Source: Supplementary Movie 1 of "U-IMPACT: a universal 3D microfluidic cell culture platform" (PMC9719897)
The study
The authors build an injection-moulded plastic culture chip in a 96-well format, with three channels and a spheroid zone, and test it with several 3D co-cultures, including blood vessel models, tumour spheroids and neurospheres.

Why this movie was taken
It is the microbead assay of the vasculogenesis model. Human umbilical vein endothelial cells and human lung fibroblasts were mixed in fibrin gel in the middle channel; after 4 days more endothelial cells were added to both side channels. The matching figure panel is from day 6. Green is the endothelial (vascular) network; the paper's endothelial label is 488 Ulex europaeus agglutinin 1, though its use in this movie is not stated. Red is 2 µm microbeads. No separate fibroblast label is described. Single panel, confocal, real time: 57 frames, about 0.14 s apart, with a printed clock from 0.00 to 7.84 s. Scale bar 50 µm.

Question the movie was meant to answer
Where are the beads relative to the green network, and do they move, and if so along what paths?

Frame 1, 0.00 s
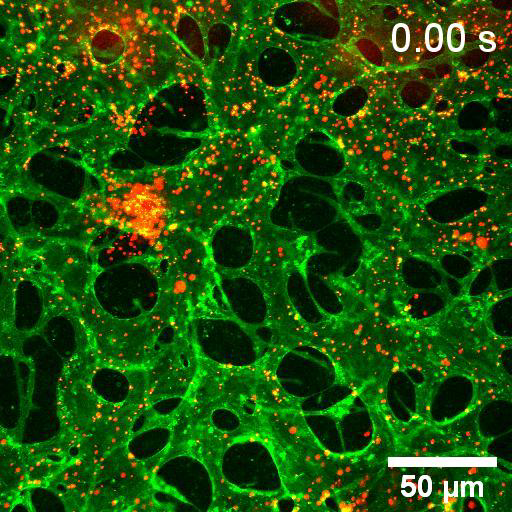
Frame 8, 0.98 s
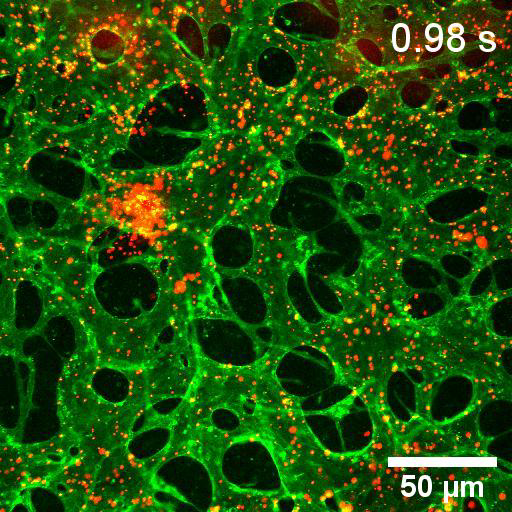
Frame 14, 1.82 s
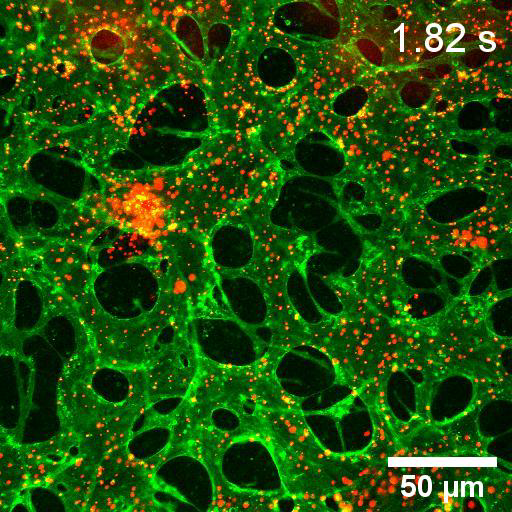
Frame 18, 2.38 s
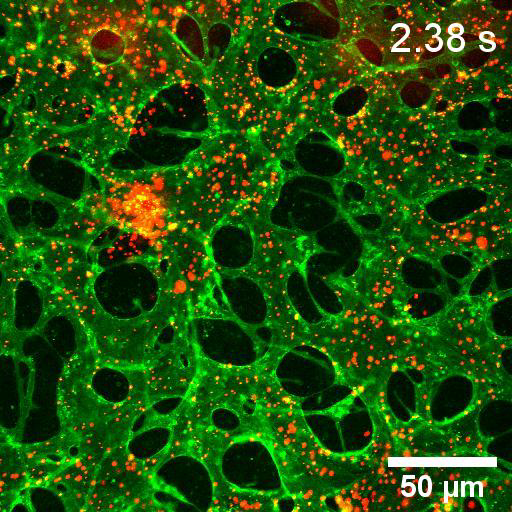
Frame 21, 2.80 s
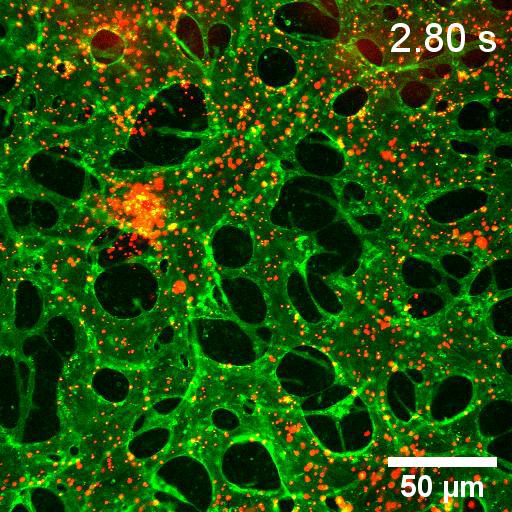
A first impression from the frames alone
Islands with many stationary beads lie beside retained bead masses, suggesting local wall breaches. Seen: most islands contain no obvious beads, but many stationary beads overlie two islands. One touches the dense aggregate, and the other has a fixed cluster on its border with beads continuing from the cluster into the island corner. Beads over the islands show almost only bead signal, whereas those in the border cluster overlap endothelial signal. No bead is seen crossing. Known: fine fibrin should block 2 µm beads unless there is a gap. Inferred: earlier local leaks, or carriage by a cell, may have put beads into the matrix there. Beads on endothelium at another depth are a strong alternative.

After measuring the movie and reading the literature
Some beads sit outside an engineered vessel network
In one lab-grown blood vessel network flushed with tiny beads, two of about sixty gaps between vessels hold groups of stuck beads, each beside one of the two largest clumps of trapped beads; whether they leaked through the wall there is untested.

What decides the matter could not be tested: there is no z-stack, junction label, dextran perfusion or second field. The one runnable test of a breach, looking for beads crossing the wall, found 0 of 74 tracks at the two islands, with a tracker not validated on a known crossing and only 8 s of movie.

The bead assay asks whether a self-assembled vessel network is a closed plumbing system. The paper says 2 um beads were perfused only through the lumen. The first reader saw two gaps with many stationary beads, each beside a retained mass, and suspected old leaks.

The observation holds. In 2 of 60-62 gaps there are four or more static beads, at all six threshold settings; 46-55 gaps hold none. The two rich gaps border the two largest static masses. Their beads shift only about 0.15-0.24 um over 5.6 s, so they are held, while other beads stream through the nearby lumen.

They may well be outside the vessels. Away from beads these gaps are as dark in green as the other gaps (19 and 21; range 7-26 over 52), and the beads are as sharp as those on the network. This disfavours an endothelial layer within the section, but not glass, gel surface or the outer slope of a vessel. One argument by the reader fails: red-only versus yellow does not reveal endothelial contact, because video compression alone lends beads the green behind them, and moving beads look alike.

Entry through the adjacent wall is untested and several measurements speak against a simple version. At most settings 2-4 other gaps touching a mass are bead-poor. Beads thin out from the mass in the upper gap but with a second far group, and not at all in the lobe. Bead number follows distance only weakly. The rim looks unbroken in the movie and in Fig. 5b, by eye the same field in green only. The upper mass lies on a weakly perfused patch. The contact between rich gaps and masses (Fisher p 0.0016-0.0085) is post hoc and rests on two gaps.

Living carriage is unlikely if vessels were fixed before the beads, as in a similar platform and as the staining protocol suggests; the order is not stated here.

Leaky, broken engineered vessels are known, nearest in PMC8452600. What remains is a small unreported exception to 'only through the lumen': two gaps, one field, cause open.

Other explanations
1) Beads at another depth (glass, gel surface, sloping outer vessel wall), about 33%. For: single plane; the 9 upper-island beads within 20 um of the cluster lie towards the left wall. Against: no extra green, and no detectable blur difference. Equal sharpness cannot exclude an offset inside the optical section. An in-section endothelial sheet is disfavoured; a non-endothelial surface is not. 2) Entry by another route (gel inlet, chip interface, loading), about 12%. For: no bead-loading method is given; the platform has a central gel inlet. Against: about 46-55 of 60 islands are empty. 3) Carriage or engulfment by a living cell, about 7%. For: fibroblasts are unlabelled; endothelial extrusion is known in rats over days. Against: in the similar MV-IMPACT platform vessels were fixed before the bead assay, and the endothelial label here is in a fix-and-permeabilise protocol. If fixation came first here, which is not stated, active transport is impossible and handling damage is a plain source of holes. 4) Codec or colour artefact for bead position, about 3%: the same two islands are rich at every threshold. The reader's COLOUR argument is undermined, however: simulated chroma-subsampled red beads take on background green (G 38 on dark, 93-113 on green), and moving beads also read high green (n=7830 detections, G 106). Red-only versus yellow does not show endothelial contact.

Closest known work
Nearest: PMC8452600 (opened at bead and leak passages): self-assembled networks without mural cells had irregular, broken lumens and more 70 kDa dextran leakage; 10 um beads were used for perfusion. Same: imperfect networks leak. Different: dextran, other cells, no bead-by-bead pattern in gaps. PMC8994007 (opened at passages): 2 um 594 beads flowed after fixation in a similar injection-moulded platform; the passages report no beads in gaps. PMC7671188 (opened at passages): living rat endothelium extrudes microspheres into brain over 3-7 days; different tissue, timescale and mechanism. PMC9687519 (opened at passages): 1 um beads inside lumens of fixed networks, dextran without noticeable leakage. PMC7787972 (opened at passages): dextran, minimal leakage. PMC10064830 (search result only): microsphere extravasation in rat brain. Left as new: only that 2 of about 60 gaps in this one field hold several held beads and both border the two largest retained masses.

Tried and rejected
Static-peak density in rings round islands gave rho 0.09, p=0.57, against an association; its low threshold (954 peaks) probably counts codec ringing. My first mass test was partly circular, since the masks could include beads over islands; a check repeats it with masses strictly outside islands at six threshold settings: Fisher p 0.0016-0.0085 but rho only -0.18 to -0.28 (p 0.03-0.17). Colour as evidence of endothelial contact: rejected. Rim gap: none seen. Crossing: none in 74 tracks, tracker not validated on a known crossing and fast beads would be missed at 0.14 s. Depth by bead sharpness: no difference, which does not prove equal depth. Literature searches found no such bead pattern on chip; they cover titles and abstracts only.

